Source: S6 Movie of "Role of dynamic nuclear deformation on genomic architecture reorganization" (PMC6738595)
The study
The authors ask how the layout of the nucleus, including chromocenters (clusters of condensed heterochromatin), changes as cells differentiate. They combine mathematical modelling, live imaging of cultured cells with cytoskeletal drugs, and imaging of mouse retina. The cultured cells are mouse embryonic stem cells lacking both LBR and lamin A/C (double knockout), two proteins that tether heterochromatin to the nuclear envelope, turned into neural stem cells and then neurons.

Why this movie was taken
It is the second of two examples of live actin imaging in double-knockout neuronal cells, 3 days after neuronal differentiation began, listed without drug treatment. Three panels side by side: left, merge (nucleus green, actin red); middle, nucleus (Vybrant DyeCycle Orange, a DNA stain); right, actin (SiR-Actin). Each frame is a maximum projection of 77 confocal planes 0.2 µm apart, every 15 min. The printed clock (h:min) runs from 00:00 to 02:00, although the caption says 3 h. Scale bar 10 µm.

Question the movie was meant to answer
How do actin and the nucleus each behave over time in these cells, and is there any relation between them?

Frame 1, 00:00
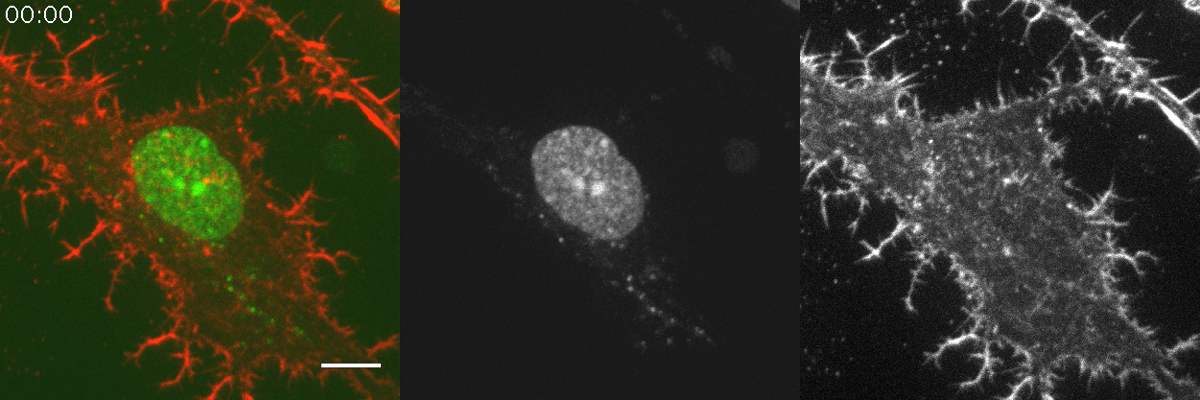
This cell is a differentiating neuron whose nucleus lacks LBR and lamin A/C, two proteins that normally tether heterochromatin to the nuclear envelope. In mouse cells, pericentromeric heterochromatin from several chromosomes clusters into chromocenters. Without the tethers, these can leave the periphery and fuse toward the interior, as in rod photoreceptors. Actin outside the nucleus can push or pull on it, partly through LINC complexes in the envelope, and a nucleus without lamin A/C is usually softer. The movie asks whether nuclear movement or deformation follows actin remodelling; no drug is listed, so this is spontaneous behaviour.

At the start the cell is spread and interphase, with broad extensions. SiR-Actin, which labels filamentous actin, is concentrated in spiky, often branched filopodia-like protrusions along its margins and in a neighbouring process, while the cell body carries a weak meshwork and scattered puncta without obvious thick stress fibres. The nucleus is a smooth oval about 20 µm long with a shallow notch on one side. Its two most prominent chromocenters lie close together near the centre, with smaller foci elsewhere, consistent with partial clustering. Actin puncta over the nucleus may lie above or below it, since depth is projected. Dye-positive cytoplasmic dots are possibly mitochondrial DNA or dye trapped in vesicles.

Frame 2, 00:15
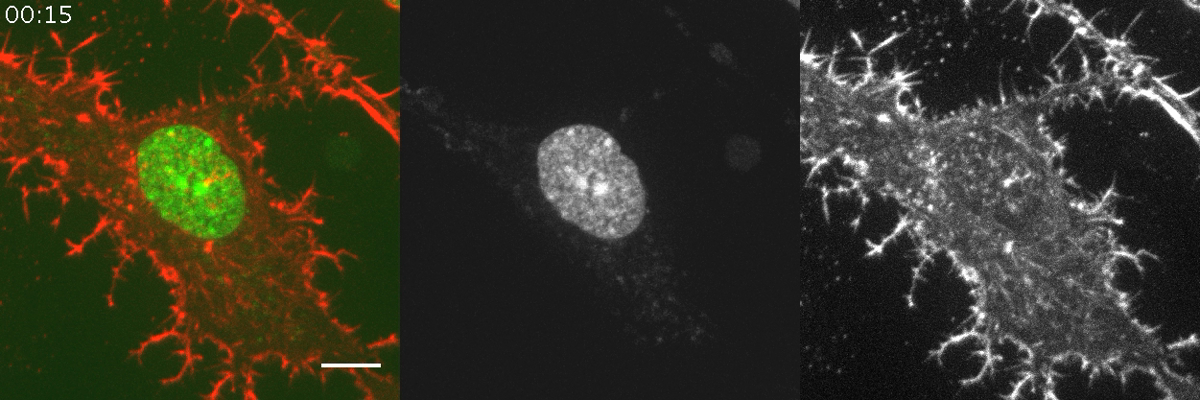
The cell is reorganising its inner actin more than its outline. A thin arc of actin appears along the upper nuclear edge, fine filaments fan through the cytoplasm just below the nucleus, the spot at its lower pole has grown into a short bright bar, and the patch projected over the central chromocenters is stronger. These local structures probably reflect polymerisation or bundling, or filaments moving together. The general rise in actin signal says less: actin brightens by roughly 10–20% even far from the nucleus, as SiR-Actin is probably still entering the cell. Most branched marginal protrusions keep their shape, so they are probably adhered and turning over mainly at their tips.

The nucleus responds little. Its left edge, beside an actin-rich region, moves inward by about 1 µm while the opposite edge barely shifts, so it becomes slightly shorter along its long axis, with its width and notch retained, and it turns clockwise by about 3°. That fits a gentle push on a soft nucleus, but a slight tilt is also possible. The two main chromocenters keep their spacing. The stronger nuclear stain probably reflects dye still entering rather than chromatin condensing, and the cytoplasmic dots have become fainter and more dispersed.

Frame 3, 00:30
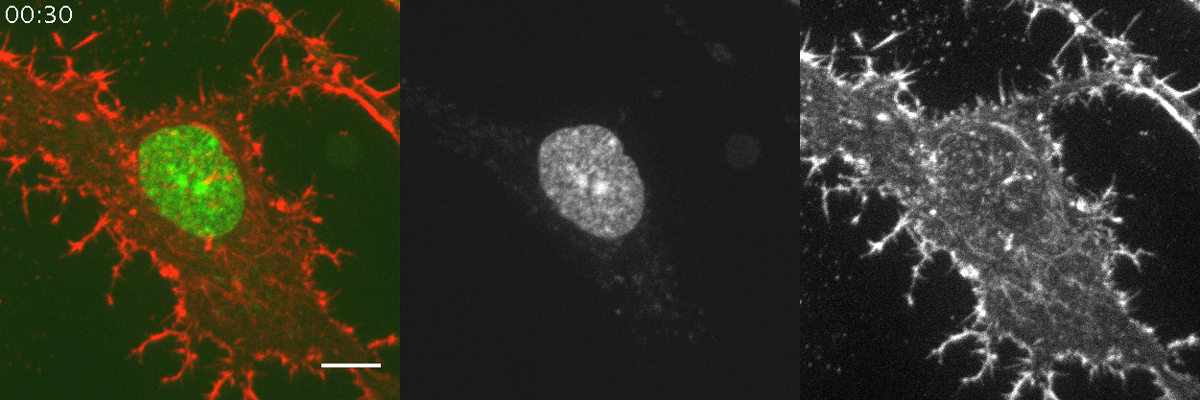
The cell is now assembling, or gathering, actin around its nucleus. A curved bundle about 9 µm long has strengthened against the upper nuclear edge, ending near the notch, and the general actin signal traces the nuclear contour more clearly. Fine filaments also curve past the lower side. The bar at the lower pole has lengthened toward the nucleus and now overlaps its edge in projection. This looks like a partial perinuclear cage. It could be coupled through LINC complexes, but fibroblasts lacking lamin A/C fail to form the LINC-anchored actin cap over the nucleus (PMC5730574), so filaments may simply be running along the nucleus as an obstacle.

The nucleus barely responds: it turns clockwise by only about 4°, its outline shifts by no more than a few tenths of a micrometre, the notch shows no clear deepening, and the two main chromocenters keep their spacing. The earlier inward shift of its left edge has neither clearly continued nor reversed. So over this interval actin changes without obvious nuclear deformation; forces may be balanced, weak or delayed. The arc lies beside a notch that already existed, so it cannot have caused it.

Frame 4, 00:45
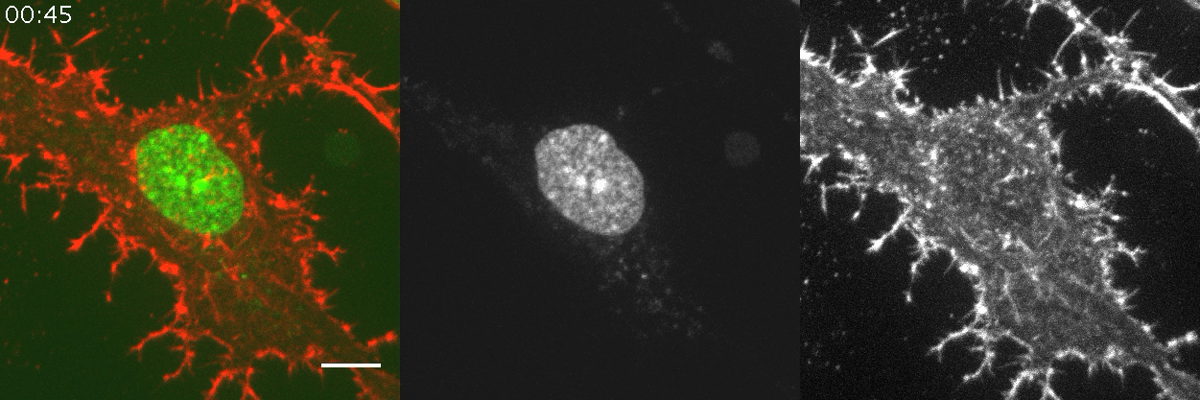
The cell breaks up the actin arc over its nucleus while the nucleus turns in place. The arc against the upper nuclear edge falls into short segments and spots, so actin no longer traces that side clearly. Elsewhere perinuclear actin is kept or gains: the bar at the lower pole spreads and branches without losing signal, and filaments curving past the lower side and right edge become sharper. More puncta cover the cell body, possibly surface protrusions. The upper arc was therefore transient, while the rest of the partial cage was remodelled rather than lost.

The nucleus rotates counterclockwise by about 9°, undoing the slight clockwise turn of the first half hour: foci near its upper end shift left, a focus at the lower end shifts right, and the central chromocenters tilt together without changing spacing. The notch turns with the chromatin by a similar angle and looks broader and slightly shallower, so it behaves as part of the nucleus. Actin puncta over the upper nucleus stay almost still as chromatin beneath moves by nearly 1 µm, which suggests that they are cortical; the streak near the centre lies where the nucleus hardly moves, so it cannot tell. Imbalance as the arc disperses could produce torque, but dynein pulling along microtubules, a known cause of nuclear rotation in other cells, fits equally well.

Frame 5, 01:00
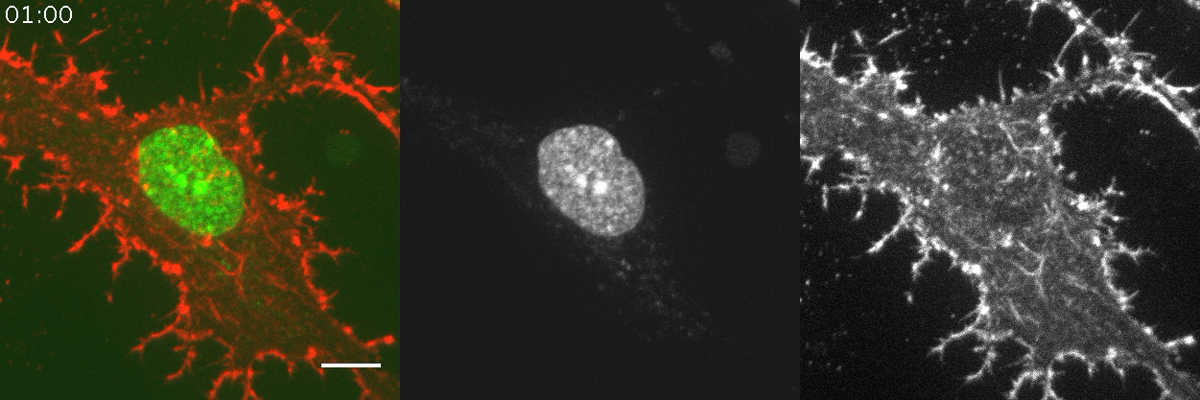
The cell rebuilds actin along the upper side of its nucleus as the nucleus reverses its turn. A thin bundle again lies along the upper nuclear edge and ends at the notch, where another filament runs outward toward the cell margin. Below the nucleus, faint filaments have become a clearer branched network, and actin still borders the left edge. The upper bundle therefore seems to come and go within tens of minutes.

The nucleus now turns clockwise by about 7° with little translation: foci near its top move right, the lowest focus moves left, and the central chromocenters tilt with unchanged spacing. The actin streak over the nucleus does not follow, staying within about 0.2 µm of its place while the chromatin beneath moves by more than half a micrometre, so it is probably cortical rather than attached to the nucleus. The turn went one way as the arc broke up and the other way as a bundle returned, which would fit torque from this actin; microtubule motors that switch direction remain possible.

The notch travels with the chromatin and becomes sharper, about 0.6 µm deep against 0.4 µm before, while the left edge is flatter beside its actin. This is the closest match so far between actin and nuclear shape, but rotation may also bring the notch into profile, and which came first is unresolved.

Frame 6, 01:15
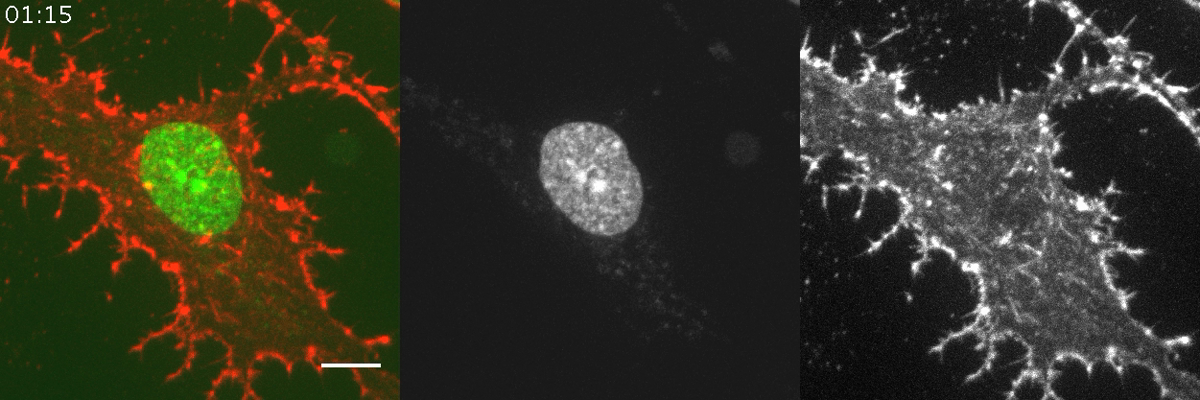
The cell loses the bundle over its nucleus but not the rest of its perinuclear actin, and the nucleus loses much of its notch. The bundle on the upper nuclear edge thins to short remnants and the branched network below breaks into shorter segments, while fine filaments gain near the right edge and the clump at the lower pole and the actin at the left edge persist. The indentation falls from about 0.6 to 0.3 µm and the outline becomes a smoother oval. Bundle and notch have now strengthened and weakened together, which fits a soft nucleus dented by actin and rebounding when released. Rotation carrying the notch out of profile could look the same.

The nucleus turns clockwise by roughly another 10°: upper foci move right and the lowest moves left, each by over 1 µm, and the central chromocenters tilt with nearly unchanged spacing. This turn continues in the same direction as the bundle disappears, whereas the arc's break-up at 00:45 came with an opposite turn. The direction therefore does not simply follow the upper actin, which leaves microtubule motors or other actin as the driver. The actin streak over the nucleus moves slightly against the turn, further evidence that it is not attached.

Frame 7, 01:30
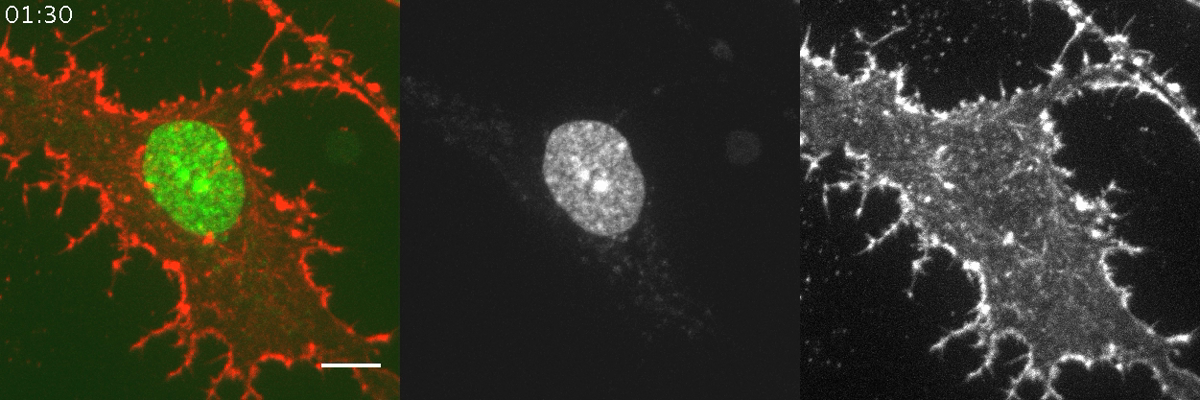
The cell again rearranges actin around its nucleus piece by piece. Faint thin filaments run between the upper side of the nucleus and the cell margin, toward the neighbouring process, and short segments lie along the upper right nuclear edge. Filaments below the nucleus thin further and those by the right edge become more diffuse, while the lower-pole clump stays large and compact. Assembly in one place with loss in others suggests locally controlled turnover rather than one cage cycling as a unit. At the lower cell margin, bays between protrusions now carry fewer fine spikes and a smoother actin border.

The nucleus shifts right by about 0.4 µm relative to the substrate, its lower end extends slightly downward, and it turns clockwise by about 5°, half the previous step. The central chromocenters keep their spacing. The notch on the right side remains shallow, scarcely deeper than before, even with actin segments nearby, so it gives no clear support for renewed denting.

The actin streak and spots near the left nuclear edge stay almost fixed as the nucleus moves, again suggesting that they are cortical rather than attached to it.

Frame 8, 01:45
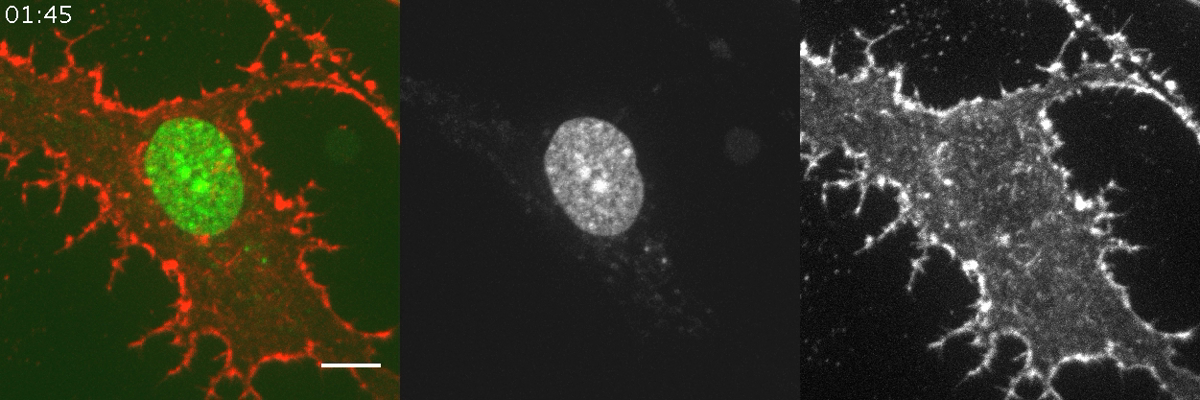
The nucleus makes the largest single turn of the series so far, while the cell's perinuclear actin weakens only modestly. The nucleus rotates clockwise by about 11°: upper foci move right, the lowest moves left, and the central chromocenters tilt together and stay 3.4 to 3.5 µm apart. Relative to the substrate it shifts sideways by only about 0.3 µm.

The filaments between the upper nuclear side and the margin become diffuse and those beside the right edge fade, but actin dims a little across the cell body as well, so not all of this is local disassembly. At the left edge the streak lengthens toward the spot below it and faintly joins it in an arc, and small curved filaments still rearrange below the nucleus. A strong turn with little upper actin argues against that bundle as its driver and leaves microtubule motors or actin elsewhere.

The shallow notch persists although nearby actin has weakened, and it turns with the chromatin by a similar angle. That favours a fold belonging to the nucleus, or a dent that relaxes slowly, over one held in place by outside actin.

Along the upper margin, the beaded, spiky border becomes a smoother, continuous actin line, probably as short protrusions retract into cortex under tension.

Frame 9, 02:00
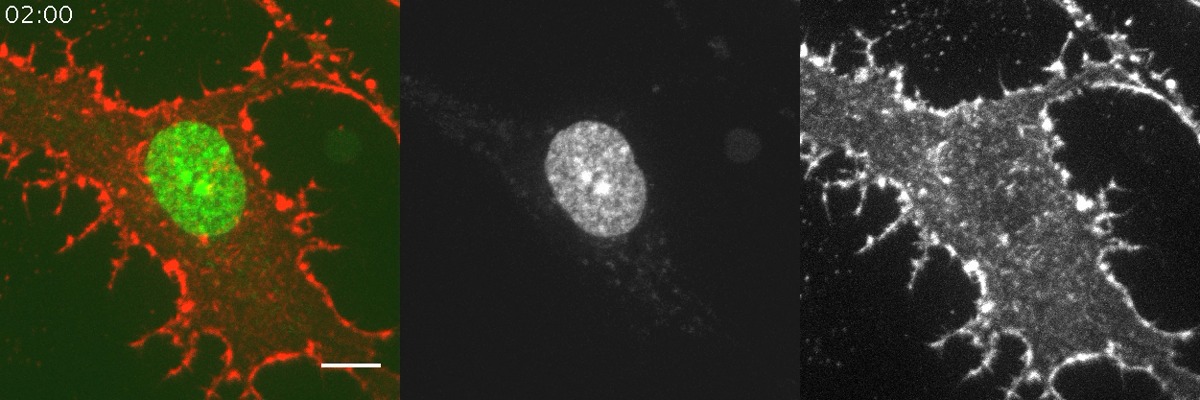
The nucleus turns back while the cell sharpens small actin structures against it. The faint arc at the left edge, running from the streak to the spot below it, becomes a clearer line, and a short bundle brightens at the upper right edge, pointing to the margin. The lower-pole clump persists, while the curved filaments below it disappear. Assembly therefore remains local.

The nucleus moves about half a micrometre away from the upper margin and rotates counterclockwise by about 8°: the lowest focus shifts right while upper foci shift left, and the central chromocenters keep their spacing. This is the second reversal, after the counterclockwise turn at 00:45, so no steady one-way driver is at work; competing microtubule motors or changing actin forces could explain it.

The notch turns back with the chromatin by about the same angle and keeps its shallow depth. Throughout the series it has stayed at nearly the same place on the nucleus, which favours a lasting feature of the nuclear surface over a dent held from outside, although actin may still have deepened it briefly at 01:00. Overall, perinuclear actin changes repeatedly and the nucleus turns and shifts modestly, but no consistent order links them, and the main chromocenters do not fuse.

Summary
In this differentiating neuronal cell, a nucleus lacking the LBR and lamin A/C tethers sits in an actin network that keeps remodelling. Actin gathers around the nucleus by 00:30, when an arc about 9 µm long lines its upper edge. The arc breaks up at 00:45 while other perinuclear filaments sharpen, a thinner bundle returns at 01:00 and is lost by 01:15, and later changes are local and weaker, including an arc at the left edge from 01:45. Some early brightening is probably dye entering.

The nucleus shortens from about 22 to 21 µm without narrowing, mostly early. It turns clockwise by about 7° up to 00:30, back by 9° at 00:45, clockwise by about 32° in all from 00:45 to 01:45, then back by 8°. It ends about 20° clockwise of its start and 1.5 µm away relative to the substrate. Its notch turns with the chromatin, is sharpest at 01:00 and is shallower from 01:15. The two central chromocenters stay about 3.4 µm apart in projection, so no fusion is seen.

Meanwhile, the cell margin gradually loses many fine spikes, and by 01:30–02:00 smooth concave edges run between the remaining protrusions.

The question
The movie answers partly. Actin reorganises within one 15-min interval, most visibly at the upper nuclear edge at 00:30, 00:45 and 01:00. The nucleus rotates in both directions by up to about 11° per interval, moves little and changes shape slightly.

Their relation is unresolved. Notch and upper bundle strengthened together at 01:00 and weakened together at 01:15, but a shallow notch existed before the arc and persisted as actin faded, always at nearly the same place on the nucleus. Strong actin at 00:30 brought little nuclear change; the largest turn, at 01:45, came with weak upper actin; and loss of the upper bundle accompanied turns in opposite directions. The actin streak and spots over the nucleus did not follow its rotation, so they are probably cortical. One cell, coarse timing and projected depth cannot show cause, and subtle coupling is not excluded.

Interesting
The margin becomes smoother and concave by 02:00. Rising contractility between persistent adhesions could explain this, but SiR-Actin is jasplakinolide-derived and can stabilise filaments (PMC12684325), and light damage is possible. I am confident of the change, not its cause. Imaging low-expression LifeAct cells at lower light, with and without SiR-Actin or blebbistatin, would separate these.

The nucleus reverses its turn at 00:45, 01:00 and 02:00. Competing microtubule motors could do this, as could changing actin forces. I am confident of the reversals, which chromatin texture, chromocenter tilt and notch position all show, but tilt could add to their size. Tracking chromocenters in 3D every minute, with dynein inhibition or dominant-negative KASH, would test the driver.

The central chromocenters stay separate while moving together, which suggests that surrounding chromatin holds them, or simply that two hours is too short for fusion. I am fairly sure of the spacing in projection, but the mechanism is a guess. Longer 3D tracking, with and without actin disruption, could measure their relative motion after subtracting nuclear rotation.

